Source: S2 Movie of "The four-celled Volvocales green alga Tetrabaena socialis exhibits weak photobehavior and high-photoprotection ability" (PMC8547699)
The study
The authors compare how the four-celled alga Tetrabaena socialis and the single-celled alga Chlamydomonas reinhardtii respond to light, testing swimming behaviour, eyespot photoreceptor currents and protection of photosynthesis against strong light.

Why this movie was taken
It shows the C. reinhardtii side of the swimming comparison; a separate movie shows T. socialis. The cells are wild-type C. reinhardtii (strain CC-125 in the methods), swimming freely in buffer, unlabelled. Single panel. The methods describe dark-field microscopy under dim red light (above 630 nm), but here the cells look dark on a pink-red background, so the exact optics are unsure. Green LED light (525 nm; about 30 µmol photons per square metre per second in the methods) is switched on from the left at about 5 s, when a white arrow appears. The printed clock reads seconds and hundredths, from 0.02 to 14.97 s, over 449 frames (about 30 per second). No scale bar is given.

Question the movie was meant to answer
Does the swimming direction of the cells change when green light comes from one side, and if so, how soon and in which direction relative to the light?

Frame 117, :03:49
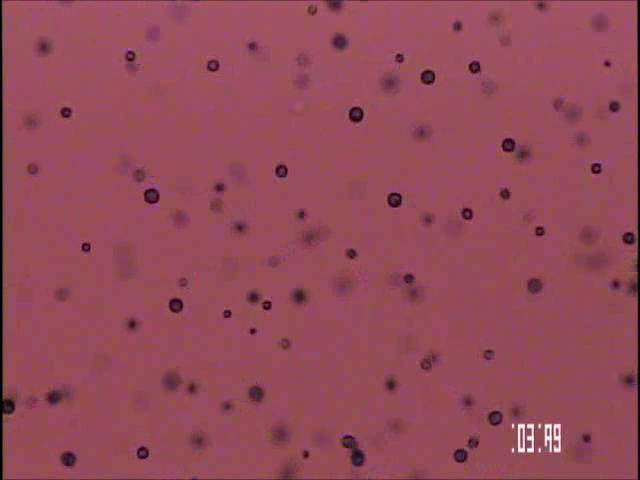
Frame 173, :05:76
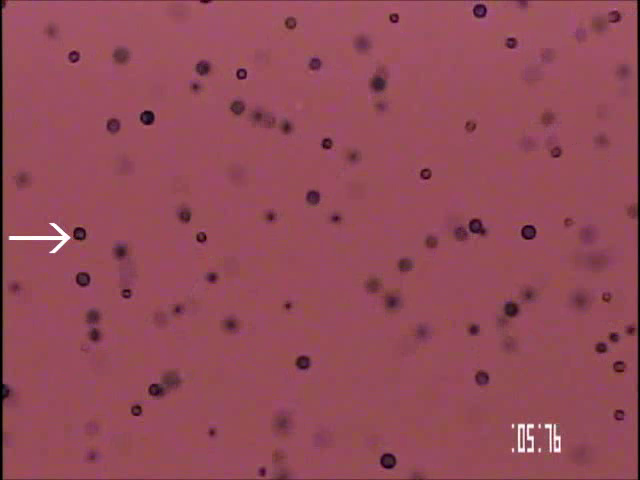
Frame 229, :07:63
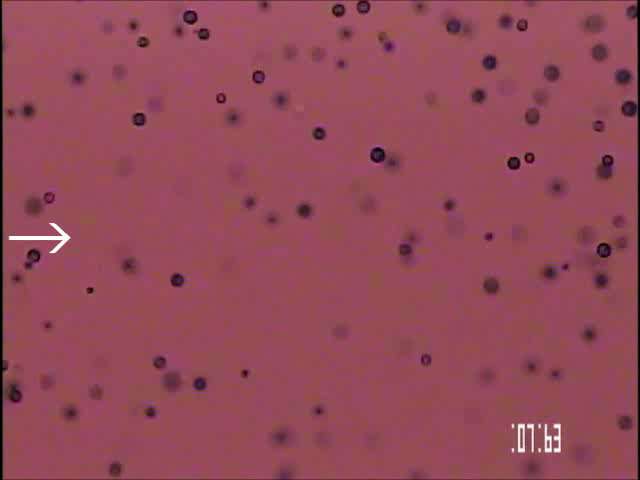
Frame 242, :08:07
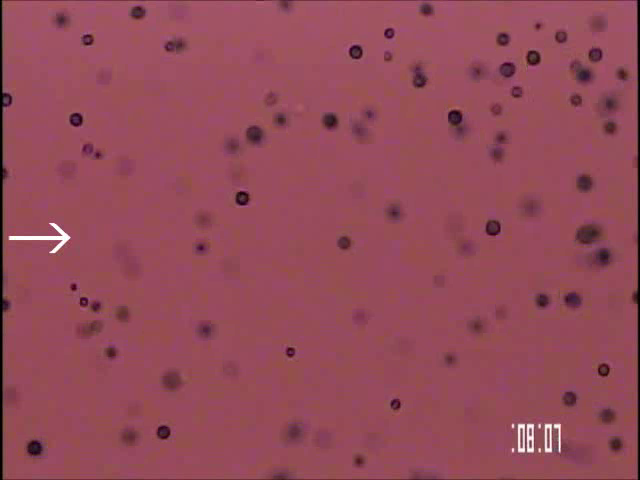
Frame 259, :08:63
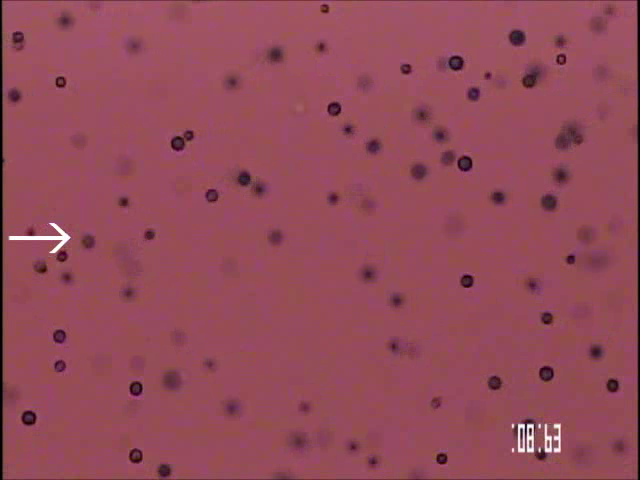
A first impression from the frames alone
Population turns toward the light with a delay of over 1 s and a slow rise. Frames: the arrow appears at about 5.1 s. About half the followed cells still gain ground toward the light until about 5.8 s (26 of 51). The share is 36 of 62 for 5.8-6.7 s, 38 of 48 for 6.7-7.6 s and 41 of 50 by 8.07 s. Propulsion does not pause. Established knowledge: eyespot currents and flagellar responses follow a light change much faster than this. Inference: the delay reflects steering added up over several body rotations, or cells that turn quickly but start at different times. The population share alone cannot separate these two, and they imply different control schemes.

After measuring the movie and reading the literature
Algae take seconds to turn toward light
When green light comes on from one side, these single-celled algae keep swimming at normal speed and line up with the light gradually over about two to three seconds, as already known for this species; the movie cannot show a true waiting period of over a second, nor whether all cells turn slowly together or start at different times.

Chlamydomonas spins as it swims, so its eyespot samples light once per turn. The first reader noted that after green light comes on from the left, the population hardly leans toward it for over a second and then turns gradually. I tracked the cells to test this.

The gradual rise is real. The arrow appears in frame 153 (clock 5.10). The share heading toward the light is 0.57-0.59 at 5.8-6.3 s, 0.74 at 7.3 s, 0.90 at 8.3 s and above 0.94 late in the movie. Among cells not already aligned, 60 of 80 turned toward the light during 6.1-8.1 s, against 69 of 141 in the dark and 27 of 50 in the first second. Swimming does not pause, and drift is ruled out.

A delay of over 1 s is not established. A break-point fit puts the onset 0.3 s after the arrow, with a range from before the arrow to 1.6 s after it. A steering model prefers 0.4 s but allows zero. Slow turning from random headings looks like a delay when few cells are counted. The near-chance first second fits a lag, slow steering or a late LED. The movie has no light sensor: background colour does not change.

The reader asked whether all cells turn slowly or turn fast at different times. The movie does not settle this. Turn rates shift by about 20 deg/s, with only 5 of 126 windows above 100 deg/s (10 of 265 in the dark). A common turn at 0.5 rad/s fits the rates but overshoots late alignment; allowing 30% non-responders repairs that. Staggered turns at 3 rad/s fit poorly, but staggered turns at 1 rad/s fit, and 2 rad/s with long waits is not rejected. A synthetic test shows the linker loses about a quarter of tracks during very fast turns, which weakens the case against them. I lean to gradual steering, only slightly to a common slow turn.

Two side leads failed: a sideways swing that shrank with better tracking and a speed dip that was not unusual. The T. socialis movie had too few tracks to weigh much.

The source paper states that most cells are positively phototactic and plots direction only after 30 s of light. The explanation is in print: PMC7616094 measured phototurns with a time constant of 0.96±0.36 s and alignment in about 2 s despite a 28 ms flagellar lag. Body rotation and flagella were not seen here, so the mechanism is inferred. Nothing new is left beyond another example.

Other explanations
(1) Staggered starts. Fast version (3 rad/s): disfavoured, p 0.004-0.045, predicting 0.10-0.17 of windows >100 deg/s against 5 of 126 observed (cell bootstrap 0.008-0.078). But windows are treated as independent, several variants were tried, and a synthetic test shows the linker keeps only 0.73-0.77 of tracks through fast turns (170-340 deg/s) against 0.96 for straight ones, so fast turns are under-counted. Likelihood about 0.1. Moderate version (1-2 rad/s): not excluded, about 0.35, and compatible with ordinary phototaxis.
(2) LED on later than the drawn arrow. No background colour step marks light-on; the zero-delay curve is slightly above the data at 6.5 s (0.20 against 0.11±0.08) and below at 7.2 s (0.31 against 0.46±0.07). Cannot be excluded up to about 1.2 s; about 0.25 as a contributor.
(3) True latent period above 1 s. Within-cell turning is near zero at 5.8-6.15 s and only 27 of 50 cells turn toward the light in the first second, but fits do not need it; about 0.05.
(4) Drift or flow: fixed features shift 0.3 px or less per 8 frames; fitted flow near zero. Below 0.02.
(5) Cells entering and leaving the field. Tracks are short (median 52 frames), so this adds noise, but within-cell turning also rises.

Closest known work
Nearest, opened: PMC7616094 (Leptos et al.). 3D tracks of C. reinhardtii; 44 full phototurns fitted, time constant 0.96±0.36 s; states alignment takes about 2 s although the flagellar lag is 28±11 ms and peak turning alone would take about 0.4 s; turns need several half-rotations. Same: fast photoresponse, seconds-long alignment, and the first reader's first explanation. Different: 5-10 µE stimulus, 44 selected good turners of 283 tracks, 3D. Our model fit of 0.5-0.7 rad/s implies about 1.4-2 s, somewhat slower, with wide error (0.3-1.5 rad/s), for an unselected population in 2D. Left as new: nothing beyond one more example under green light.
Also opened: PMC8309459, same group's assay, scored after 15 s of light; no onset curve in the passages read. PMC5471259: abstract only.

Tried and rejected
Claim that per-cell rates exclude staggered starts in general: withdrawn. It held for the first set of simulations (2-6 rad/s, all cells responding) but not for slower or partial responses.
An upward (sideways) swing at 5.5-6.1 s, peak about +0.45 with the first tracker: fell to about +0.25 with the better tracker, began before the arrow, and had no matching sustained within-cell upward turn. Treated as sampling.
A speed dip after the arrow as a biological light sensor: the largest 7-frame drop was at frames 155-156 (-0.3 px/frame), but with a longer paired test it ranked 70th of 420 frames, with 55% of 51 cells slowing. Rejected.
Background colour as an LED sensor: no step.
Splices or frozen frames: none seen.

